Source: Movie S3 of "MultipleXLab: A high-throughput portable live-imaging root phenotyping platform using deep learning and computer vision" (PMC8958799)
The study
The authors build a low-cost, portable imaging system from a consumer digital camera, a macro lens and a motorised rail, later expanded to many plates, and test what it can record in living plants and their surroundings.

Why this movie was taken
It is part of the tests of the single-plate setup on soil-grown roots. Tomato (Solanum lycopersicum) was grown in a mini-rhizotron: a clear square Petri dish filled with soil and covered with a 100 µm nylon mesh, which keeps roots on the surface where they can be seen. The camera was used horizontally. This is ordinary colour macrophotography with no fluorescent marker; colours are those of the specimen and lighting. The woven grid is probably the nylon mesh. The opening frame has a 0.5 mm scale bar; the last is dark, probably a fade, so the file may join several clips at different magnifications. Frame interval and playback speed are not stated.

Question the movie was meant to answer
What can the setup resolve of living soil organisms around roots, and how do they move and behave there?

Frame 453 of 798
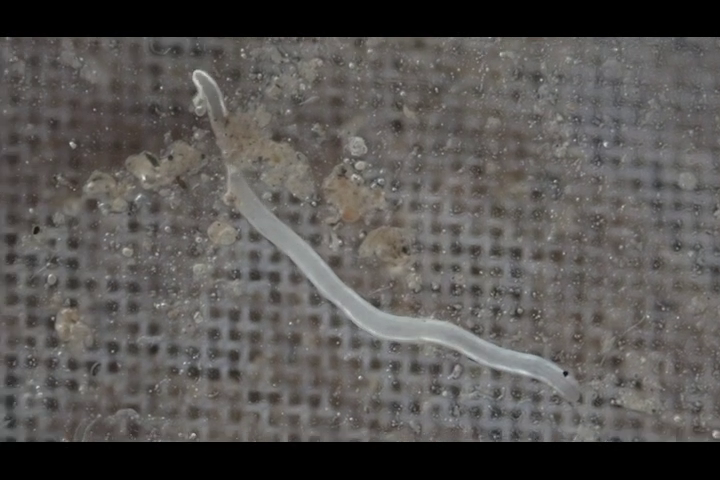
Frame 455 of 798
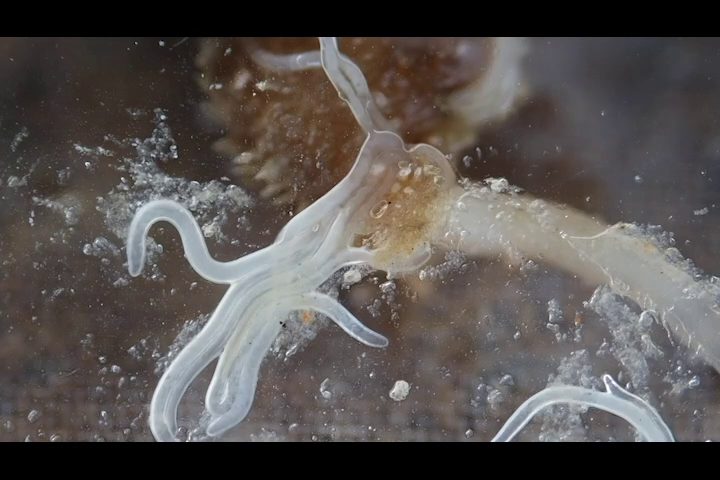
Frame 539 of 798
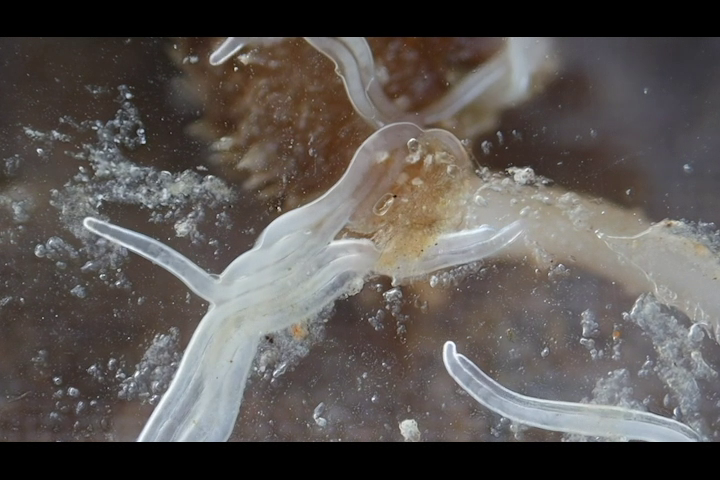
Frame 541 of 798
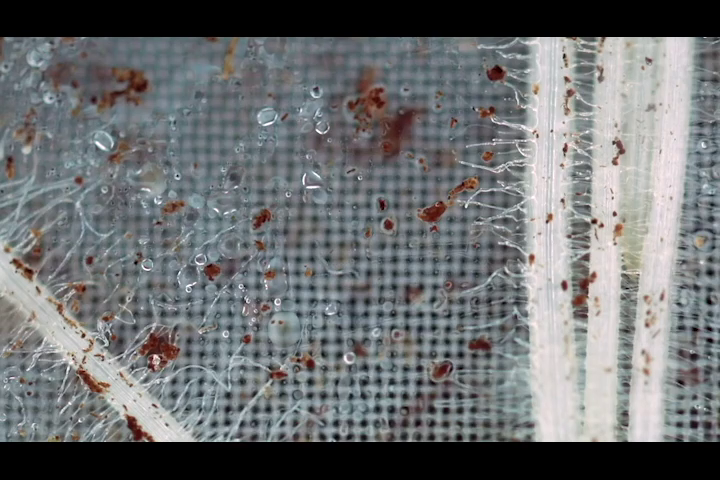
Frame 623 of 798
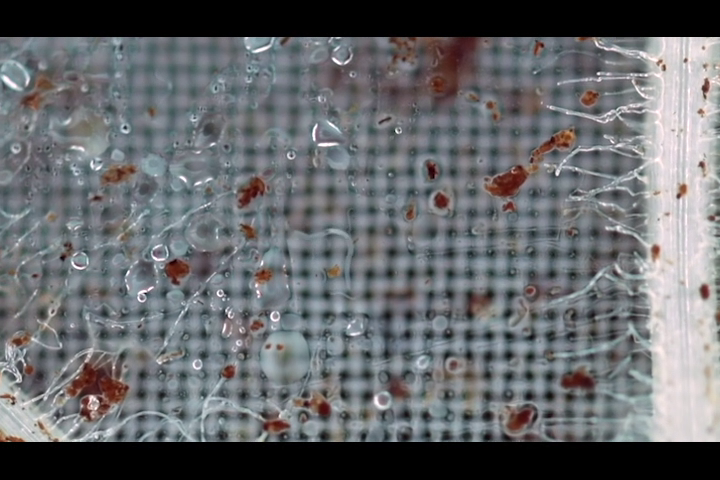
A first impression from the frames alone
Worms gather at a browned root end and remain there while actively sliding. Seen: many smooth worms lie in parallel against browned tissue and keep sliding past one another without dispersing. No comparable crowd appears on the firm roots in other clips. Known: decaying tissue feeds microbes that small oligochaetes eat. Inference: the worms may track decay, may cause the browning, or may be held by water film. The clips were chosen by the authors, so the absence elsewhere is weak evidence.

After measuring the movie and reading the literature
White worms crowd beside a browned, failing seedling
In one short clip, a bundle of small white worms presses and slides against the browned end of a seedling axis beside what looks like a hairy tomato seed; the sliding is measured, but what drew the worms, what holds them and who caused the browning are untested.

What cannot be tested comes first. This is one bundle at one site in one clip of 85 file frames with unstated timing. No arrival, earlier healthy tissue, inert wet object or worm identification is available. So nothing here shows attraction, staying or cause.

What is seen is a bundle of smooth white worms lying side by side against browned tissue at the end of a pale plant axis. Two cuts isolate the clip, and an editing zoom of 1.16-fold makes even soil drift. Once the zoom is removed, 167 of 511 patch trials in the bundle moved 3 px or more over six file frames. In seed coat, root shaft, soil grains and brown tissue, 0 of 1,608 did. Movement ran both ways along the bundle in 9 of 10 windows, so strands do shift against each other, though bending and peristalsis contribute and the patches are not separate worms. An earlier dense-flow test failed to separate bundle from still root and is reported as such.

The bundle persists to the end of the clip but changes. A rough pale area does not fall, yet it includes soil grains, and its largest connected part and core fill both decline. 'Without dispersing' therefore holds only loosely.

The 'fringed brown body' resembles the hairy tomato seeds in Movie S2. The site is better called a germinated seed with a browned seedling end than a root end alone.

The plainest explanation is that decomposer worms, probably enchytraeids, share a wet, rotting seed. Enchytraeids are known to eat microbes and plant matter. A smooth outline with cusps suggests a water film around them, but my attempt to measure that outline failed. Film alone, with no food cue, remains a serious rival. The tissue is brown from the first frame and no biting is visible, so whether worms or decay came first is unknown.

Sampled frames of three other movies show no such bundle, nor do later clips of this file, but none is a matched control.

The paper says only that worms and nematodes were seen interacting with tomato roots. Figs 1, 2 and 4 do not show the scene, and supplementary images could not be opened. The nearest opened papers cover decomposer feeding and contact-bound worm masses. What is left is a single attractive example, useful as a prompt for a wet-control choice test.

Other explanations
Water film or capillarity alone, no food cue: 25%. For: smooth outline, cusps, parallel packing. Against: 33% of bundle trials move and tips extend and withdraw, so worms are not pinned, though film can hold moving worms. No inert wet control. Worm-to-worm aggregation as in worm blobs: 5%. For: contact persists. Against: strands roughly parallel, and separate worms lie nearby. Worms caused the browning: 5%. For: contact only. Against: brown in the first frame, no biting seen, brown tissue moved 0 of 248 trials, but order is unknown. Chance shelter, or authors placing or choosing a crowded seed: 10%; clip choice is certain, placement is not reported. Damage first by another agent, worms later: compatible with the main reading and not separable; a dark-headed larva-like animal in another clip is not linked to this seed. Editing artefact for the motion: rejected, since 0 of 1,608 trials moved in four still regions after zoom removal.

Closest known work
PMC11083476 (opened) is the nearest for the explanation: enchytraeids as decomposers, E. albidus intermediate between eaters of litter and of microbes. Same: feeding logic. Differs: transcriptome study, no seedling, no crowd; worms here are not identified. PMC10523214 (opened): contact-bound worm blobs with an effective surface tension and shape change against drying. Same: moving mass held by contact. Differs: review of entangled blobs, not a seedling in soil. PMC8958799 (source, opened): same movie, worms at the tomato root surface; no crowd or browning in passages read. PMC5780396 (opened): live imaging of nematodes near roots; no such crowd in passages found. Abstract openings only: PMC10495593 (tubificine blobs), PMC6522220 (C. elegans aggregation), PMC6052019 (root-knot juveniles drawn to tomato root tips). Left as new: only a single filmed instance at a browned seedling end beside a seed.

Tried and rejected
ORB registration gave no output and SIFT was unavailable; static patches were used. Dense optical flow flipped global sign between pairs and gave bundle medians (0.42 px) barely above root shaft (0.25 px), with a static maximum (2.44 px) above the bundle maximum (0.99 px), so it did not support sliding and was set aside as registration-limited; longer-interval patch matching with four still controls replaced it. Debris box and brown/root kymograph line rejected as static controls because worms cross them. The outline trace jumped between edges and is no film measurement. Mesh pitch differs between clips and this clip has no scale bar, so no worm size is claimed. Searches found no open paper on enchytraeid crowds at dying seedlings; the search covers titles and abstracts only, so older or closed work is not excluded.

